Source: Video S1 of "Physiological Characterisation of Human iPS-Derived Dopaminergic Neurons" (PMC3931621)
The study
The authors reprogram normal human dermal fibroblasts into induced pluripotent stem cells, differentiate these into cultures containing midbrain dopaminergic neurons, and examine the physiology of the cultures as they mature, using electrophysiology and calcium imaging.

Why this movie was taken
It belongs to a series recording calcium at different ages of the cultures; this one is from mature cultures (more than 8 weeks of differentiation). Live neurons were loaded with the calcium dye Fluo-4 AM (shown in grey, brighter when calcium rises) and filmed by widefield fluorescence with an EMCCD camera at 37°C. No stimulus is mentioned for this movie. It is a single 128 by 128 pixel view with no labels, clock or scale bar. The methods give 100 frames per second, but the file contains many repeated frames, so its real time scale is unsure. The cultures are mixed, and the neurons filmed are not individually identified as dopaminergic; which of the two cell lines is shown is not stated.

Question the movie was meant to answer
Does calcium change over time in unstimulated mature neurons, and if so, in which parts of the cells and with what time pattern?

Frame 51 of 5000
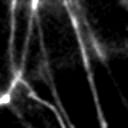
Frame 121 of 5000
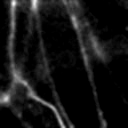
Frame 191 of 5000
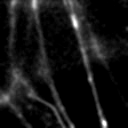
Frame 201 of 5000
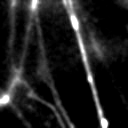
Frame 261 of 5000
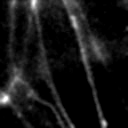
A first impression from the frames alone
A kinked neurite straightens, and a bulb-tipped tether appears where its knob used to be. Seen: at frame 51 the far branch runs from the junction to a small knob and then round a bend. By about 1591-1744 the knob and bend have come closer together. By 2691 a stub projects from the knob side. By 3156-3761 the branch runs as a smooth line, with a twig ending in a bulb close to the former knob. The bulb stays almost in place while the parent neurite moves off. Inference: the knob was probably an adhesion or contact that held the branch kinked. When tension took up the slack, the shaft pulled away and left a membrane tether. This links the early knob to the later twig, which the notes treat as newly appearing. A side sprout or a focus change could give part of this picture. The twig brightens with the branch (3761), so it probably belongs to the same neuron.

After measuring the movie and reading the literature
A kinking nerve fibre recoils; a bulb-tipped twig separates
In one nerve fibre in one calcium movie, a small knob is drawn sideways, the fibre then springs back to about where it started, and a bulb-tipped twig separates at the drawn-out knob and later reaches a neighbouring fibre; why this happens was not tested.

The cause of this sequence could not be tested: there is no adhesion or membrane marker, no z-stack, no force measurement and no second movie. What follows rests on one event in one neurite.

The reader proposed that a knob on a kinked neurite was an adhesion, and that the straightening shaft left a bulb-tipped tether at that spot. The link between knob and twig is partly confirmed. Along the twig axis a single ridge moves from 8 to 13.8 px by frame 2543, then forks at about 2650-2870. One arm, the shaft, swings back to 4 px. The other, the bulb, lies at 17.8 to 20 px. Single frames show a stub growing from the corner at 2692 and a distinct bulb by 2827. A 4-px step between last knob and first bulb position means that their identity is inferred.

Several measurements go against the reading. The turn at the knob was small at first (9 degrees), grew to 36 degrees by 2600-2720, and only then relaxed. The bulb lies about 12 px from the original knob position, and it is the branch point that comes back near it. The bulb is nearly still only at about 3200-3750, then advances from 20 to 26 px and meets the lower-left neurite. Contour slack is 2-5%, within placement error.

The bulb's calcium follows the shaft (r=0.76; largest shifted value 0.06) and not the lower-left neurite (0.13), and blur does not explain its amplitude. The twig therefore probably belongs to this neuron.

A test of a rival changed my weighting. Before the fork, the knob-to-bend segment becomes 2.2 times as bright as the distal shaft, then falls to 1.3-1.7 after it. The long neurite at the same rows shows no such hump. This favours a side strand lying on the shaft and unzipping, although gathered slack or local focus could also do it. In the same field a thin strand opens as a loop beside the second neurite. That loop has no bulb or recoil, so it is not a repeat. I rate tether and unzipping equally, about 35% each, with active extension about 20%.

The source text and figures that cover this experiment report only calcium signals. The nearest opened paper, PMC5478281, already describes tension-driven straightening, unzippering and lateral protrusions that attach to nearby axons and pull. What remains is one unscaled human example. A membrane label with z-stacks and a known frame interval would separate the explanations.

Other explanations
1. Side strand lying along the shaft and unzipping from it (about 35%). For: knob-to-bend brightness relative to the distal shaft is 0.98, 1.04, 1.50, 1.88, 2.18 (2600-2720), 2.08, then 1.67, 1.32, 1.44 after the fork. The long neurite at the same rows shows no such hump: 0.73, 0.73, 0.77, 0.88, 0.87, 0.93, 0.96, 1.18, 1.56, so row-wise focus tilt or illumination does not explain the rise, though local focus still could. In the same field a thin strand opens as a loop beside the second neurite, faint from about 1459-2026 and clear by 4708-4978, so strands do part from shafts here; that loop has no bulb or recoil and is not a second case. Against: two strands are never resolved in the knob-to-bend segment, and the early ratio near 1 means doubling would have to develop.
2. Active sprout or extension dragging the shaft (about 20%). For: net bulb displacement is about 12 px outwards while the branch point returns to near the start; late advance 20 to 26 px to contact. Against: during most of the separation the shaft moves more than the bulb.
3. Pre-existing twig revealed by focus (about 7%). For: focus index changes. Against: dark gap beyond the knob before 2650 even in bright frames; progressive emergence.
4. Drift or splice (about 3%): small measured drift, smooth tracks.

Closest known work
PMC5478281 (opened by keyword passages; not read whole): axons of mouse olfactory explants zipper and unzipper by competition of tension and adhesion; paths straighten unless held by an obstacle; pulling opens new loops; thin lateral protrusions 'can attach to nearby axons and pull on them'. Same: moving vertices, straightening, strands separating, lateral processes reaching a neighbour. Differs: species and neuron type, no calcium dye; in the passages read no single knob is followed into a bulb-tipped twig. What is left as new is only that single-neurite sequence with shared calcium transients in human iPSC-derived cells.
Not opened (abstract openings only): PMC4699001, axon zippering model; PMC13578904, membrane nanotubes pulled from axons; PMC13342227, AFM forces to detach neurites.

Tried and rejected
Automated minimal-cost contours: end points jumped to a neighbouring spot and starts slid along the junction; not used. Local peak tracking jumped to the bend at 1355-1571 and after 2651 followed the branch point in the forward pass; the kymograph was used for the fork. Frame interval: differences show no phase modulo 10, so no speeds are given. Post-contact correlations (bulb-shaft 0.82, bulb-lower-left 0.56) were not taken as coupling because regions blur together. My first version gave tether the higher weight and blamed focus tilt for the brightness ratio; the long-neurite control went against that, so the tether was lowered and unzipping raised. A nearby free dot also drifted, about 6 px left and 7 px down over 59-2975, so the support may move; this is not resolved.

